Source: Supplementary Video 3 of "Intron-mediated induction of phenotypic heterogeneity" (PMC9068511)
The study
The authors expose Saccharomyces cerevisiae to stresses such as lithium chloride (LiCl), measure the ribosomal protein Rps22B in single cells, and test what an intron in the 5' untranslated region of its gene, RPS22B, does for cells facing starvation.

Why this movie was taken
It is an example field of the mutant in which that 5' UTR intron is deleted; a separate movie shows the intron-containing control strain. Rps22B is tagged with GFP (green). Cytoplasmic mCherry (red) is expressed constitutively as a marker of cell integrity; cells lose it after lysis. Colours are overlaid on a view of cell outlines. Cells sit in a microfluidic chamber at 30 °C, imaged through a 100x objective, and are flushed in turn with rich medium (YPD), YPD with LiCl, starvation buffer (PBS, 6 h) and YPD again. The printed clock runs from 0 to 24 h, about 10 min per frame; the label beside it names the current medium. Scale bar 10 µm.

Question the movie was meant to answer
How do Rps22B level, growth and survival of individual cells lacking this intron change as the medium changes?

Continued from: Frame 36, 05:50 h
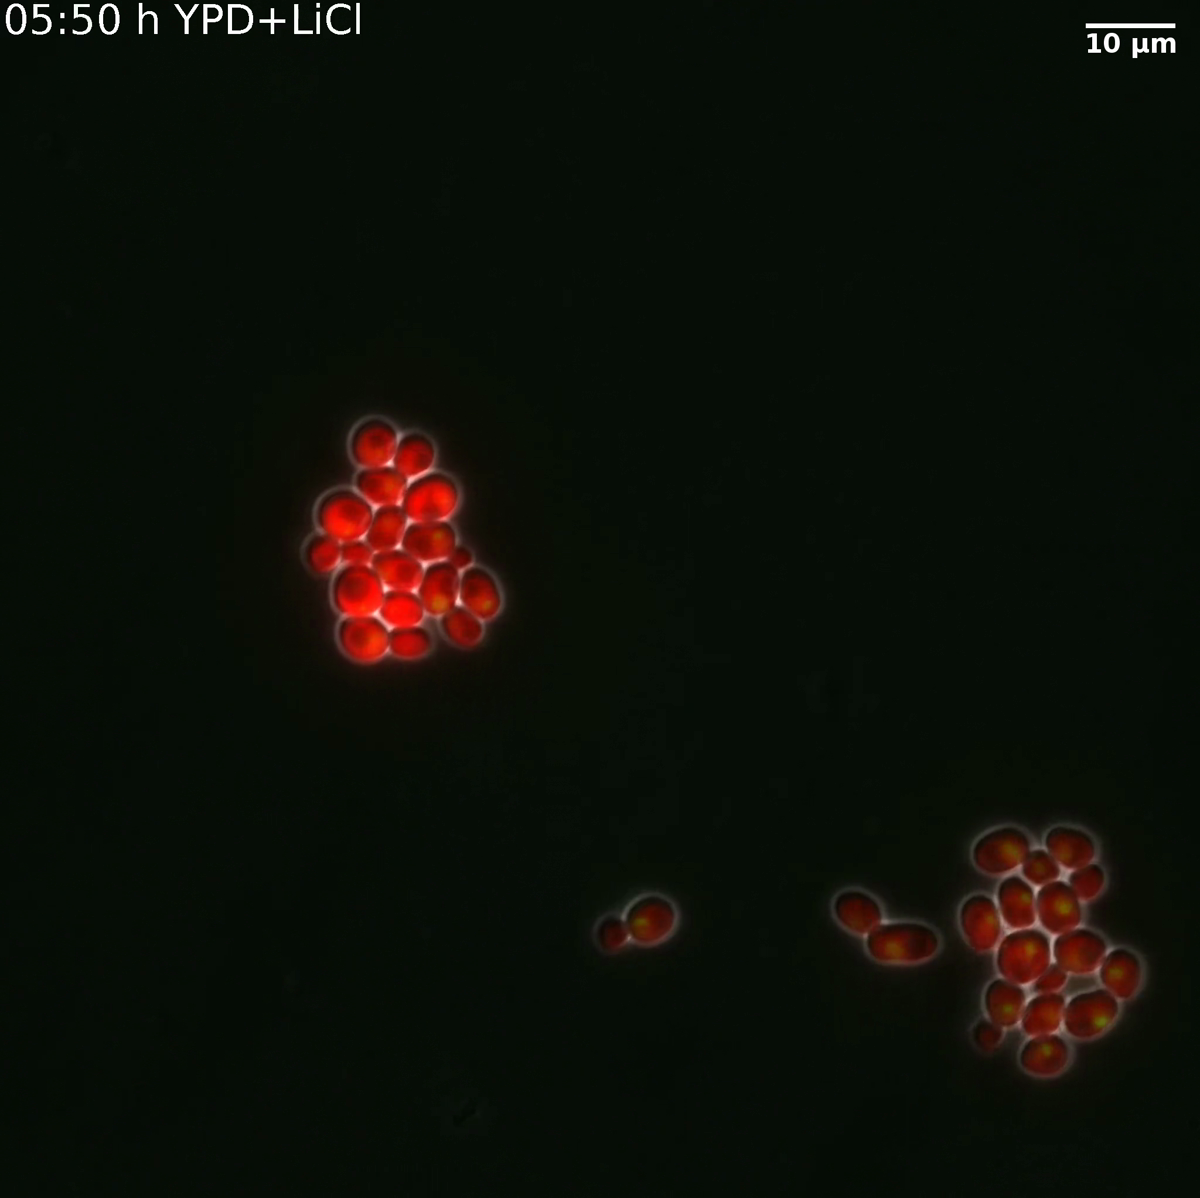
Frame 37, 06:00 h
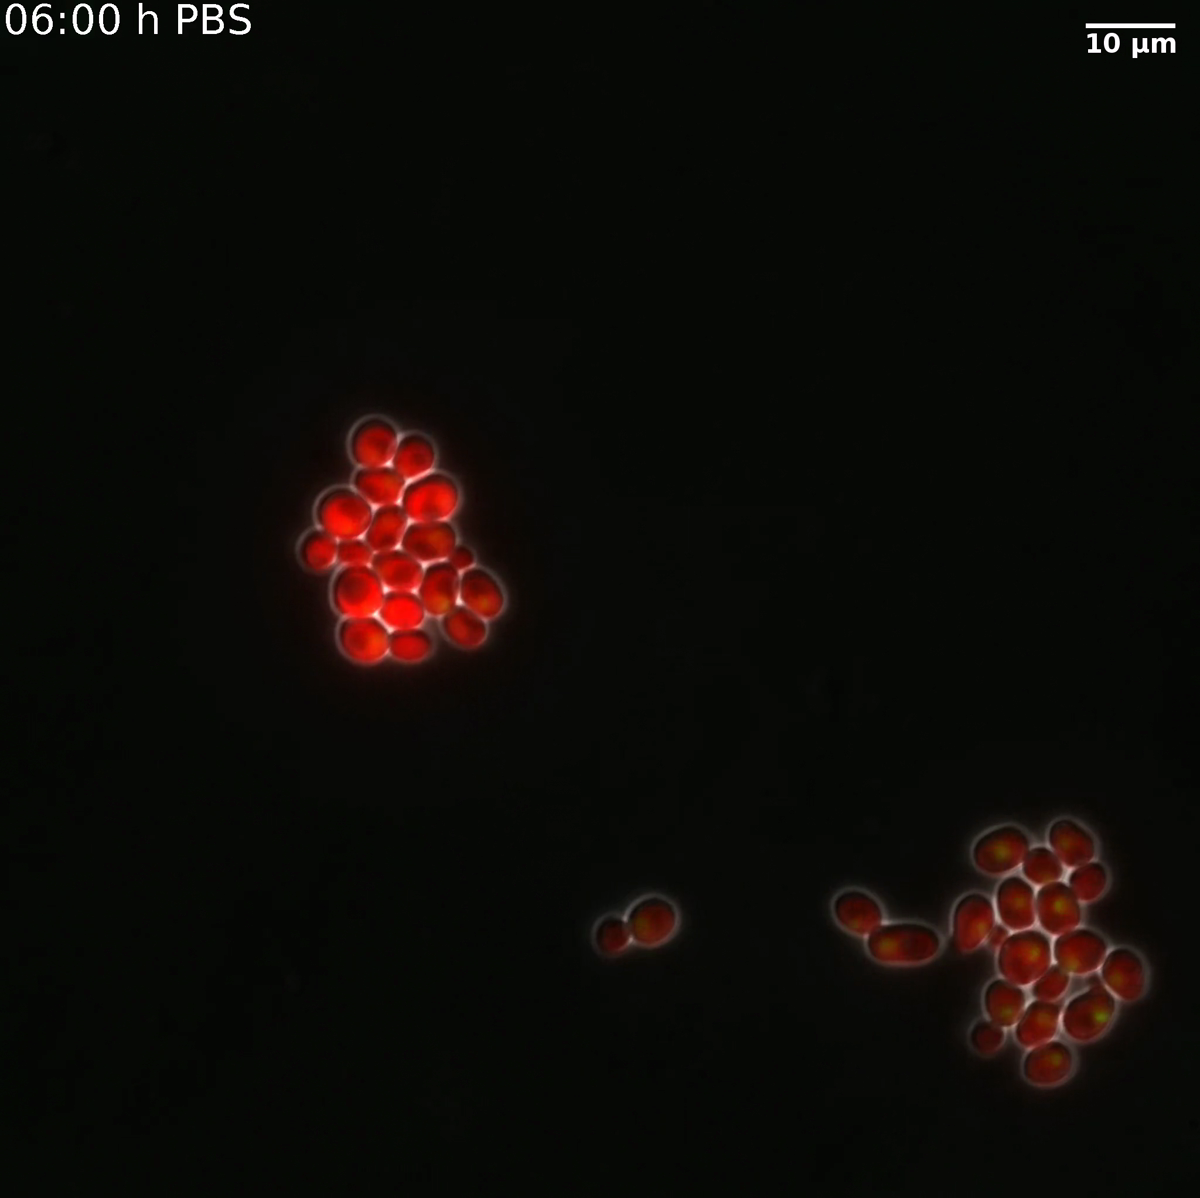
The mutants have just lost their nutrients and LiCl together, but after at most ten minutes in PBS they still look like growing cells. In the lower group, a tiny bud shows in the cleft between the cell facing the elongated pair and the large mother beside it, as the two move apart; either could own it. The small buds at that group's margin and on the solitary daughter have enlarged. These cells probably passed Start before the medium changed, so this is not evidence that they can begin a cycle while starving.

In yeast generally, glucose loss lowers PKA and TORC1 activity within minutes and represses ribosomal protein genes. Ribosomes already built last much longer, which fits Rps22B-GFP patches that remain visible. The diffuse background drop is probably loss of fluorescent YPD, not Rps22B. Leaving LiCl should also cause some water uptake: the area covered by both groups jumps by about 8% in this one interval, roughly twice what growth had been adding, which fits modest swelling. Every cell retains mCherry, so the switch itself has lysed none.

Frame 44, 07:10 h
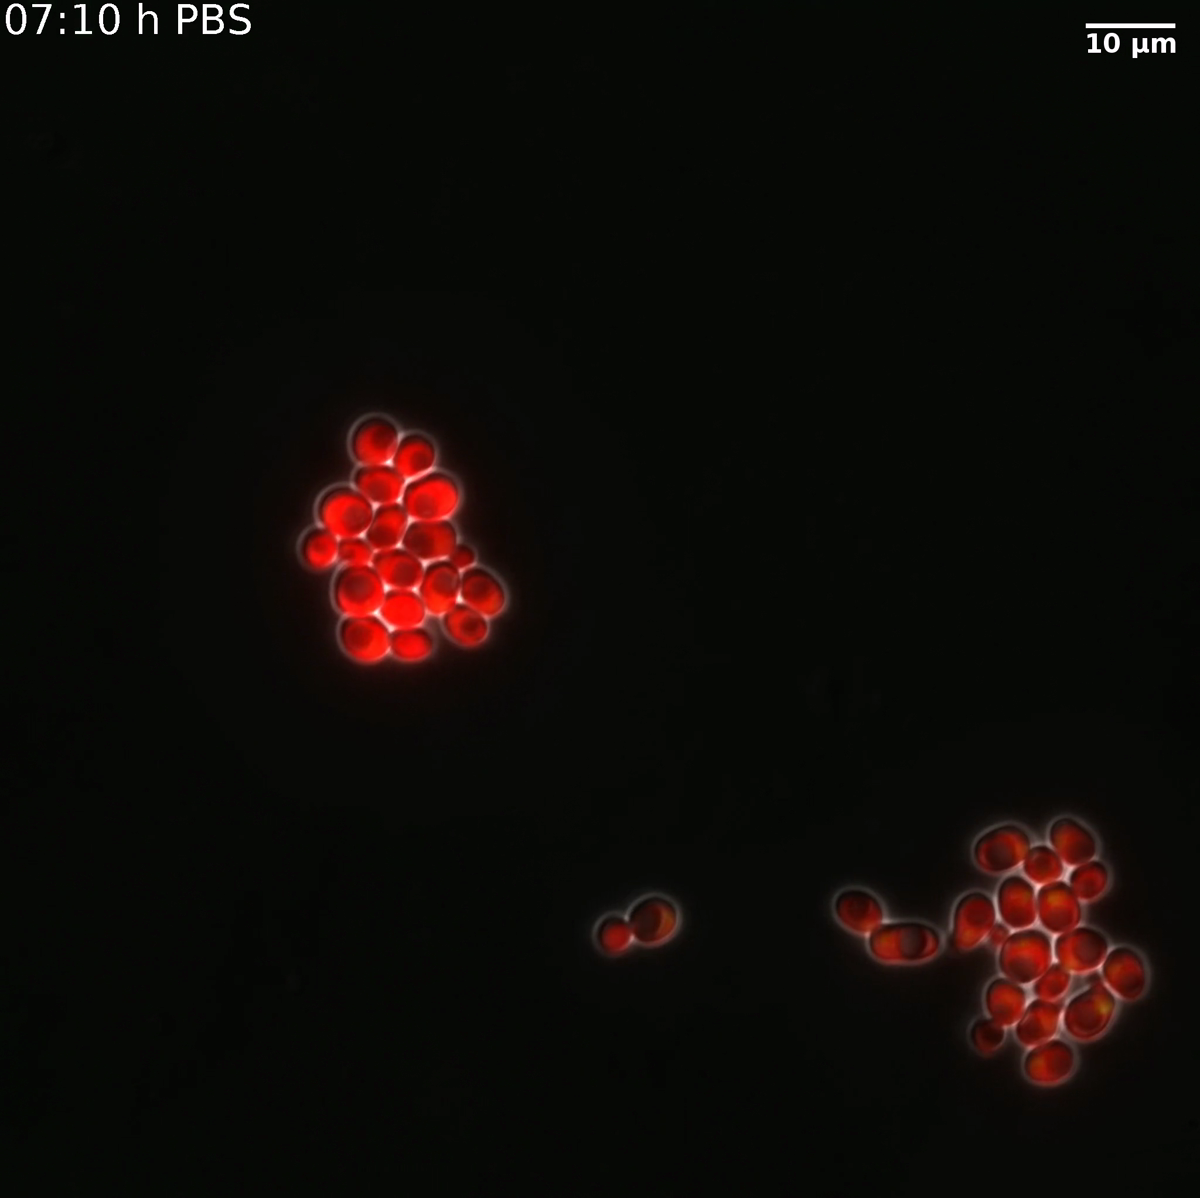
The starved mutants have stopped growing and are reorganising internally. No new bud appears in 70 minutes, and the tiny buds at the upper group's margin and inside the lower group stay tiny. Those cells had probably passed Start, so the lack of bud growth suggests that PBS also halts growth after commitment, as expected without carbon for energy and wall synthesis.

Many cells now show a large, rounded compartment that excludes mCherry, almost certainly the vacuole. It is already visible in the elongated cell by 06:10 and becomes obvious in the solitary mother by 06:50. In other yeast, glucose withdrawal enlarges the vacuole from about 25% to 40% of cell volume (PMC4811765); leaving LiCl could add to this here.

Compact Rps22B-GFP patches fade or spread, with remaining signal beside the vacuole, again arguing against vacuolar protein. This could be reduced nuclear or nucleolar Rps22B as ribosome production stops, but starvation also acidifies cytosol and dims GFP. mCherry brightens modestly, perhaps because it still matures without dilution by growth and is squeezed into less cytoplasm; no cell has lysed.

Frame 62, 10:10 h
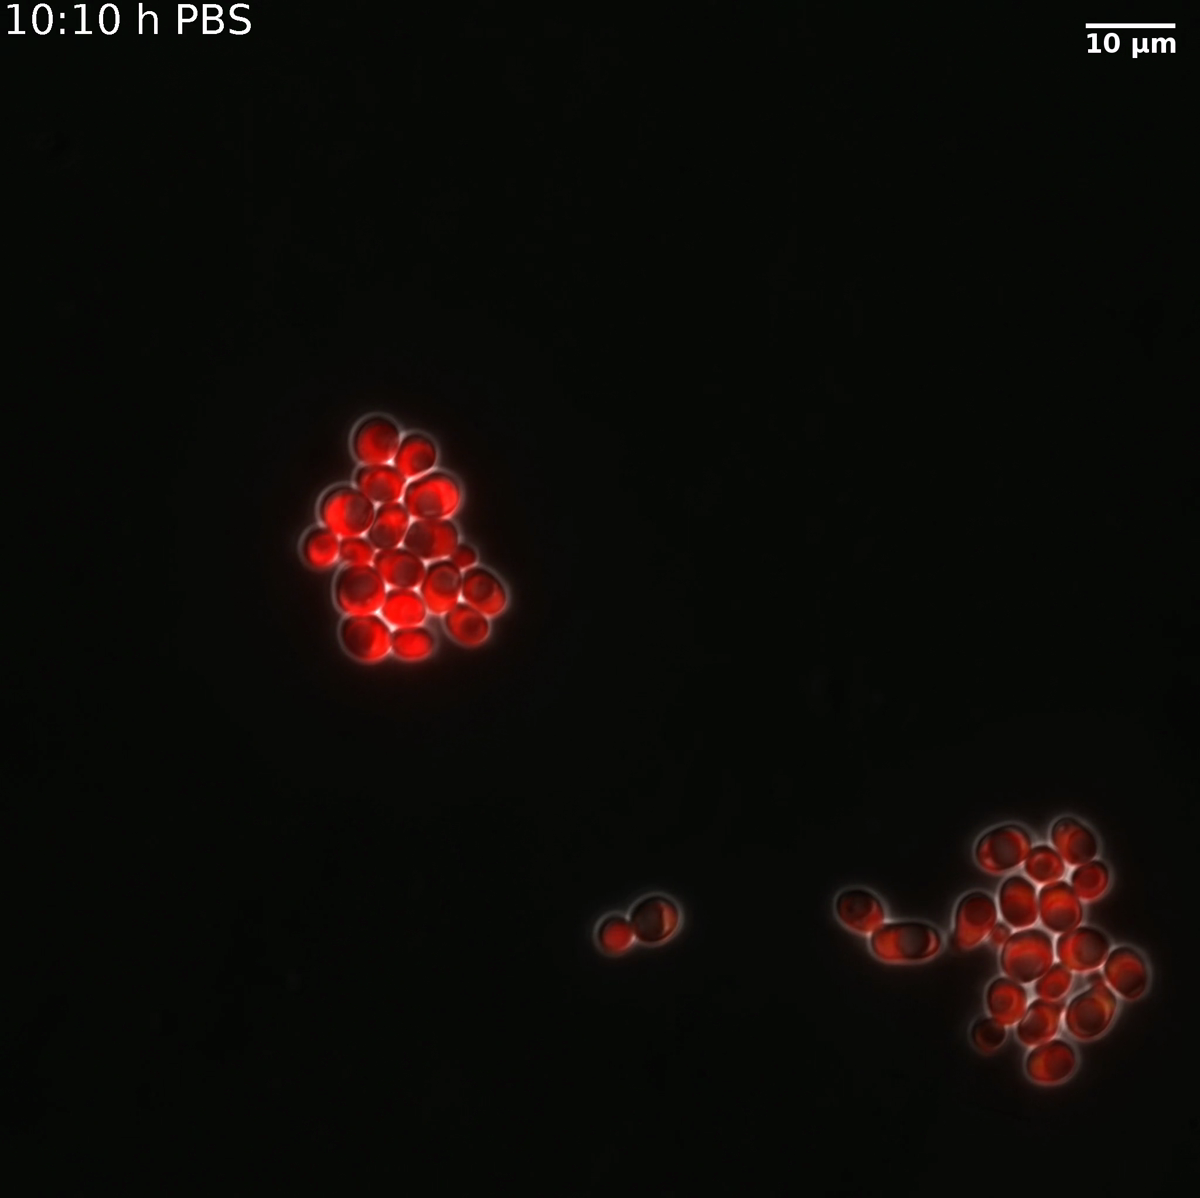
The starved mutants are holding a quiescent-like state: over three hours no new bud appears, and the tiny buds left at the upper group's margin and inside the lower group stay tiny. This extends the earlier evidence that growth stops even in cells that had already budded.

Vacuoles become better defined in many cells. In the solitary mother, the vacuole confines most of the cytoplasm to a crescent on one side.

The remaining Rps22B-GFP fades gradually in both groups; the bright patches lose a third or more between the first hour of PBS and mid-starvation. Without growth it cannot be diluted, so turnover or bleaching is likely. Acidification usually acts within minutes and alone would explain this slow decline less well. The vacuoles stay dark for mCherry, a fairly acid- and protease-resistant protein, so I see no sign of bulk autophagy. In other yeast, a sharp drop in glucose can sustain bulk autophagy (PMC5407857), so its apparent absence here may reflect the complete lack of nutrients in PBS, or delivery too small to see.

mCherry slips slightly, reversing its earlier rise, but gradually and in most cells, unlike the loss expected on lysis. All cells appear intact, though survival will be tested when nutrients return.

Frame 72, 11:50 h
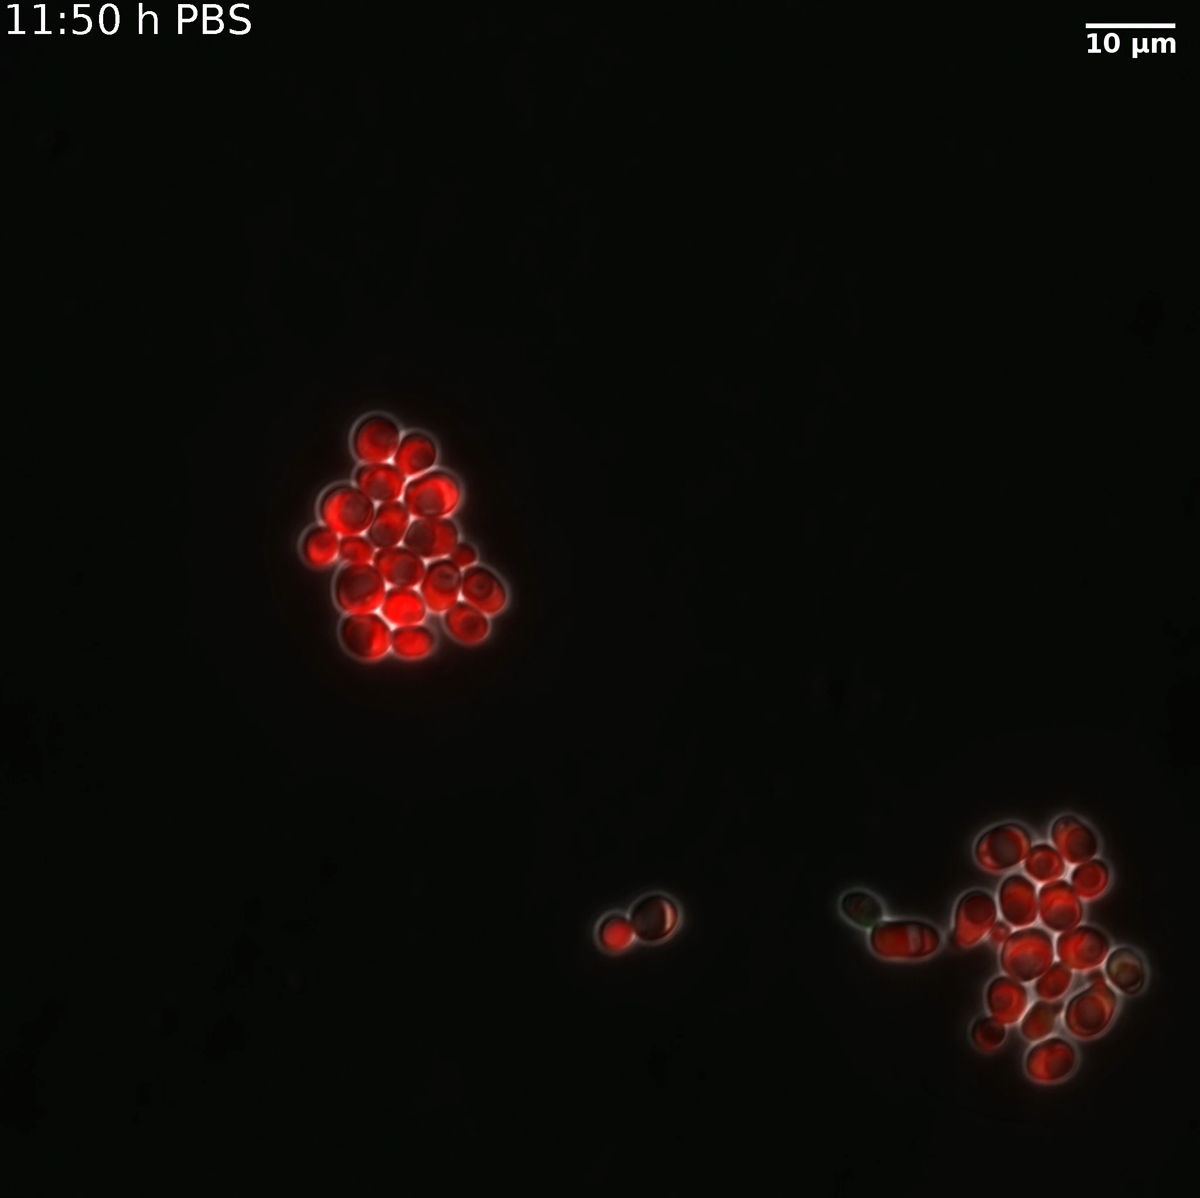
Starvation is now killing some mutants: late in PBS, individual cells are losing membrane integrity while their neighbours stay sealed. The elongated cell's daughter starts losing mCherry around 11:30, has almost none by 11:50 and has shrunk slightly, whereas its mother keeps its signal. This pair must therefore already have completed cytokinesis. A cell at the lower group's outer edge also loses most of its mCherry by 11:50, and one deeper inside is dimming, perhaps at an earlier stage. Loss this fast and selective fits lysis, not bleaching. My "quiescent-like state" therefore doesn't hold for every cell.

The faint GFP-channel signal left in lysed cells could be Rps22B held in ribosomes, which escape less readily than free mCherry, or autofluorescence of dying cells.

Probably ATP reserves are running out, so ion gradients and membranes fail; without the intron, costly ribosome production may have drained reserves beforehand, though only the control can test this. The upper group shows no lysis, and there is still no bud growth.

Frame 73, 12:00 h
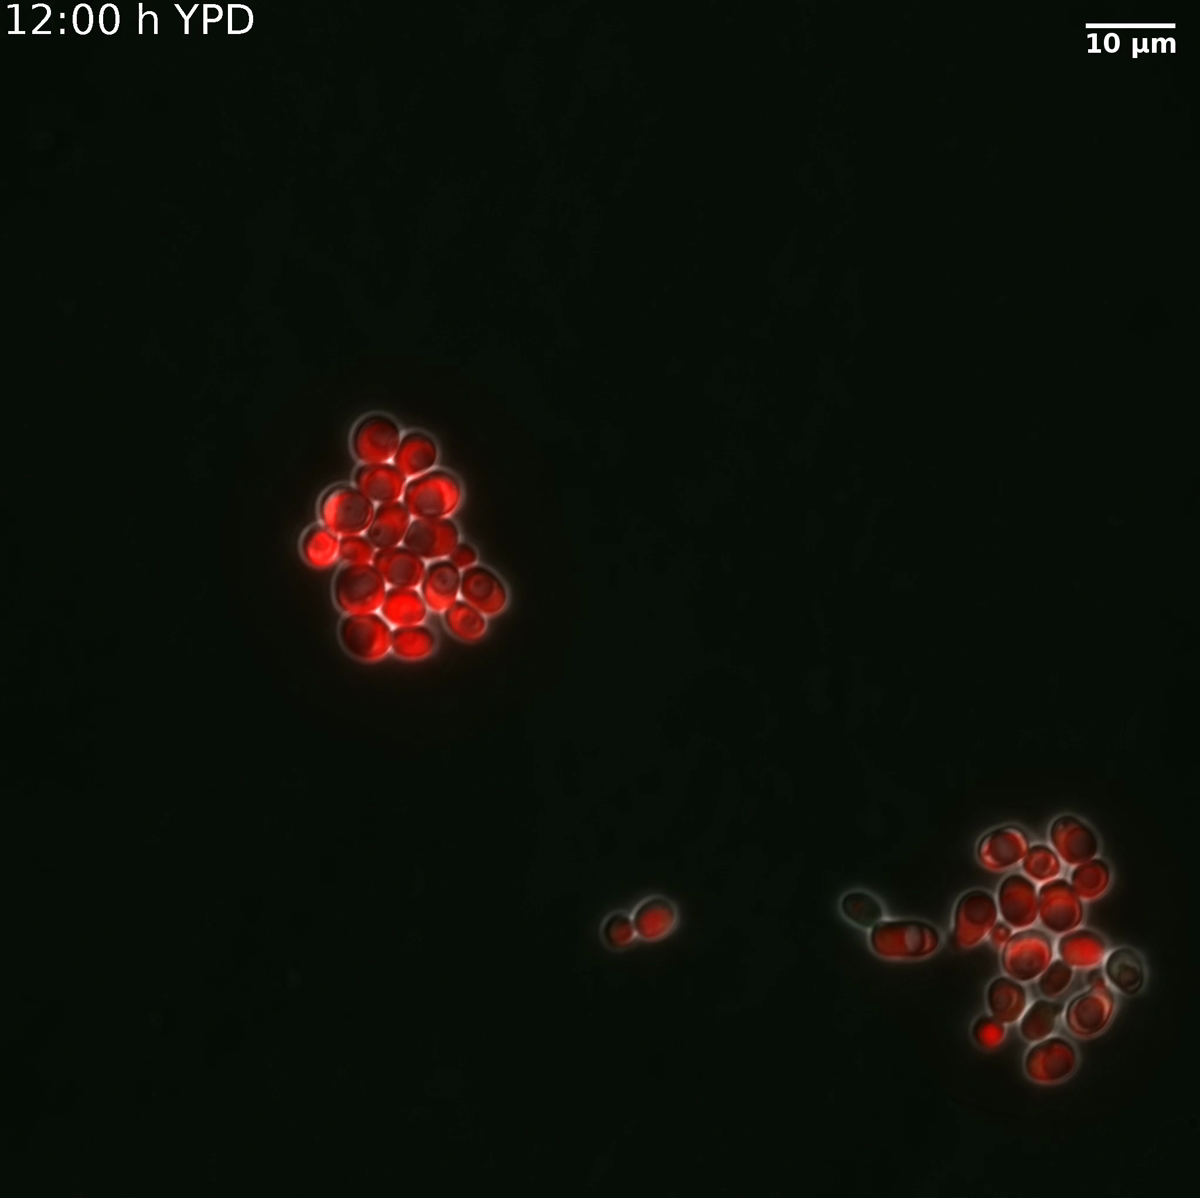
Nutrients return, but the mutants' starvation damage keeps unfolding: after at most ten minutes in YPD, no cell has resumed budding and more are failing. The solitary mother loses her large mCherry-free vacuole, fills evenly with mCherry and shrinks slightly. A cell on the lower group's outer side and a small one at its margin do the same. Their vacuolar membranes have probably ruptured, spilling acid and proteases into the cytosol; simple vacuole shrinkage would explain the even filling less well.

The solitary mother's daughter was already evenly filled at 11:50 and now loses much of its mCherry, suggesting that vacuole collapse can precede plasma-membrane leakage. Inside the lower group, the earlier dimming cell fades further and a neighbour follows. These deaths probably began in PBS, though refeeding could add stress.

The upper group still shows no clear lysis. Rps22B-GFP has not visibly risen in surviving cells; the brighter GFP background is probably YPD fluorescence.

